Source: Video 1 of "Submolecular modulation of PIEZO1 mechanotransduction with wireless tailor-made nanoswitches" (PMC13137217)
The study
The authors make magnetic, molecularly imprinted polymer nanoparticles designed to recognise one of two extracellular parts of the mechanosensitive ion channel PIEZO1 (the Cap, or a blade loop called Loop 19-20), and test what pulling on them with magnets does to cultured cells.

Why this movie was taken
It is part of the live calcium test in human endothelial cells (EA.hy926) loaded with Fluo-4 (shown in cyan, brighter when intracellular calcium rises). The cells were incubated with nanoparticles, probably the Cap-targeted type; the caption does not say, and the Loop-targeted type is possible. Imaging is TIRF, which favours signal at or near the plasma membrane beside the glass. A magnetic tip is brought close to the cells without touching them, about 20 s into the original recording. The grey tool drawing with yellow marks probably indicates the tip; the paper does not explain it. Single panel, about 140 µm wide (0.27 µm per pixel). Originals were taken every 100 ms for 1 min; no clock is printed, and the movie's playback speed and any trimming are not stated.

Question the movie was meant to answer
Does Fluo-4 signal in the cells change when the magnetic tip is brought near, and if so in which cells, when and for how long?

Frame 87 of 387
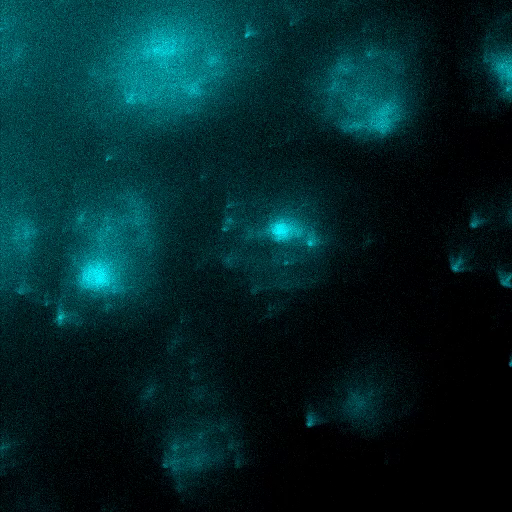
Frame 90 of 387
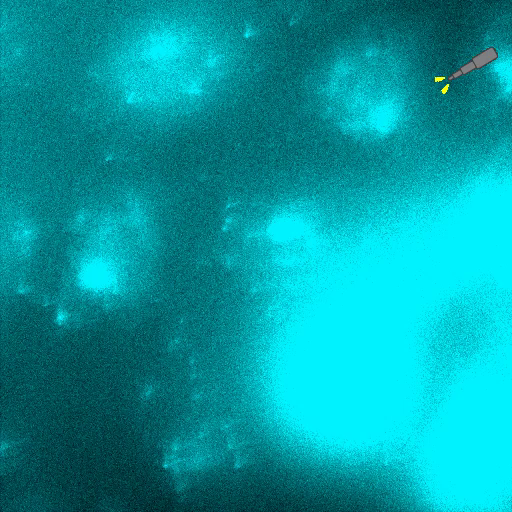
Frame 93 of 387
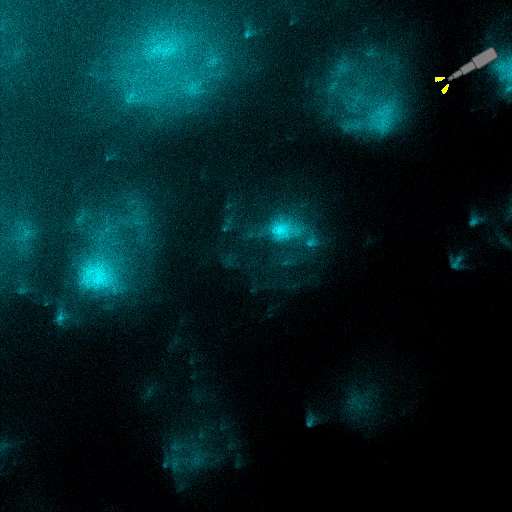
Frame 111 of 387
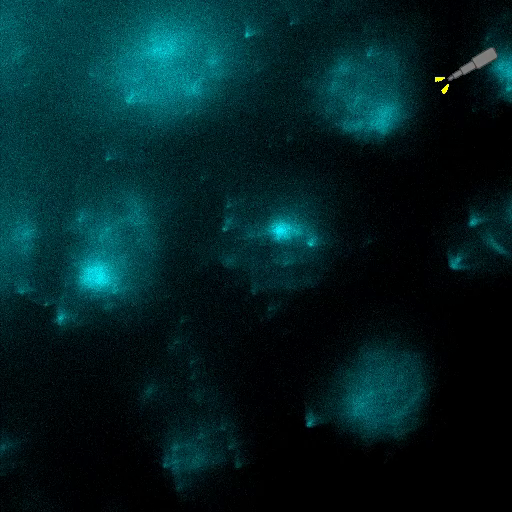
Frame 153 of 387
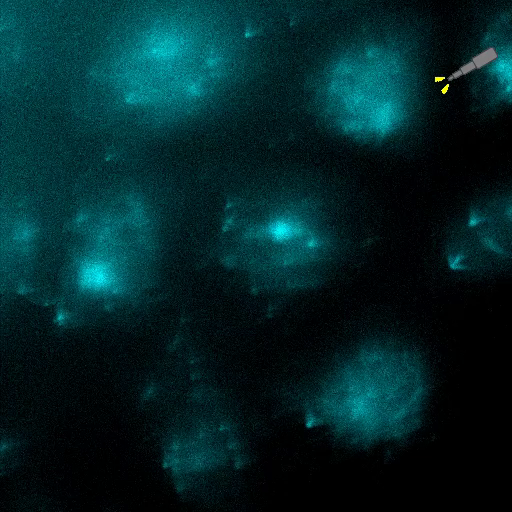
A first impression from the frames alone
The body brightens more than threefold while the wedge at the same cell's margin hardly changes. Seen: the wedge keeps nearly its earlier brightness while the rest of the footprint fills. Calcium spreading through the cytoplasm should raise Fluo-4 in every connected region, including the thin margin. Inference: part of the rise may be the cell base settling into the evanescent field, since the wedge is already against the glass and has little to gain. Alternatives are dye held in a compartment in the wedge, local buffering, or display compression of bright pixels. Pre-existing marginal wedges could serve as an internal test that separates calcium from membrane approach.

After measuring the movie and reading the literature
Cell body brightens more than its bright corner
In one cell, after the magnet approached, brightening swept across in about one second and the already bright corner rose later and by less than the rest, but it did rise, so it is not the steady reference the first reader took it for.

The tests that would settle the cause, a calcium-insensitive dye, unclipped intensities and an ionomycin end point, are not available. What follows about cause is inference.

In one isolated cell, almost dark before the magnetic tip arrives except for a diffuse core and a small bright wedge at its left corner, the footprint fills after the flash at frames 90-92. The first reader saw the body gain far more than the wedge. That holds, but the wording is too strong. The wedge tip rises from 65 to 94 display levels by about frame 153 and to 118 at the end, and a box round the wedge doubles, then triples. It looks steady because the brightening reaches it last.

That brightening sweeps right to left in about 0.8 s, roughly 34 um/s if distinct images are 100 ms apart. I read it as a cytosolic calcium wave. Only this cell of five measured shows a clear slow sweep; one more is ordered but faster. The light added first has less texture relative to its mean, yet absolute texture also rises, so it is not purely diffuse. A base settling on the glass is not excluded and may contribute more in the slow phase, when fibres appear.

The 'threefold' is unsafe because black is clipped. Plausible offsets give 1.4- to 2.8-fold for the right body at +2 s, and the paper's CaPINS cells stop near dF/F0 0.75. Still, no positive offset makes wedge and body equal. Contrast over surroundings, which a constant offset cannot alter, gains 12-15% in the wedge at +2 s and about 30% at the end, against 30% and over 80% in the core; in the first second the two do not differ. An added copy of the wedge is detected.

Poor scaling is common in this movie, not special to wedges. Among spots with rising surroundings, 12 of 12 at +2 s, 32 of 38 near frame 207 and 21 of 27 at the end gain less than their surroundings, a count biased by clipping; interior texture in some cells gains more. Video 2 points the same way but its focus varies; Video 3 cannot test it.

The paper shows this field before and 4 s after in Fig. 4A-i but measures one square per cell. Pairing TIRF with epifluorescence for Fluo-4 is known and is the missing control. This is an ordinary imaging caution, with one cell's modest difference as its only new part.

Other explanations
1. Base settling into the evanescent field (first reader): about 20% as main cause of the fast rise; about 40% for some part of the slow phase. For: wedge gains least; texture ratio climbs from 0.058 to 0.107 and fibres appear later; small wedge shift. Against: fast ordered sweep, and the wedge itself rises as it arrives. Not excluded.
2. Calcium excluded from or buffered in the wedge: about 10%. Against: the wedge box rises 2.2- to 3.1-fold on display.
3. Display effect as full cause: about 10%. Clipping explains much of 'threefold'. Against: no positive offset equalises the folds, ROIs are unsaturated, core passes the wedge level, and offset-free contrast still differs from +2 s.
4. Fluorescein-labelled particles as constant spots: about 5%. Labelled particles were used on fixed cells (Fig. 3C). Nothing read says they were used in the calcium test, but it is not excluded. Spots also occur in Video 3 (no particles or biotin-imprinted ones), which weakens but does not remove this.

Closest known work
Nearest: PMC2762904 (opened by keyword): Fluo-4 in astrocytes, TIRF and epifluorescence almost simultaneously, to separate near-membrane from global calcium. Same dye, and the control missing here; no wedge/body comparison in the parts read.
PMC3203865 (opened by keyword): local mechanical stimulus beside HUVECs gives local or cell-wide calcium rises, by FRET sensor; different stimulus, no TIRF.
PMC6685976 (opened by keyword): TIRF Piezo1 flickers with camera black level subtracted before F/F0; local flickers, not a sweep.
PMC4285862 (opened by keyword): evanescent light falls exponentially with distance, the basis of rival 1.
PMC13037106 (abstract only): magnetic particles acting through Piezo1.
Left as new: only that one wedge gained less than its cell body in this assay; no paper found states it, over ten searches of titles and abstracts.

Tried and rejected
Fold change on display values: rejected, black level clipped. Saturation or bright compression: rejected. Whole-field drift: rejected. Video 2 at the fixed +2 s window: rejected, it overlaps a flash (image 48) and focus-like loss.
Corrected from my first version: four marginal spots in two other rising cells have contrast 0.88, 0.70, 0.90 and 1.06 at frames 199-216, not 0.70-0.95; doubling them is detected (1.77, 1.40, 1.75, 1.87).
Results against my reading: core contrast no higher than wedge in the first second; absolute texture rises in the fast phase; clear slow sweep in 1 of 5 cells; 6 of 38 and 6 of 27 spots outgain their surroundings, mostly cell-interior texture (up to 4.45).

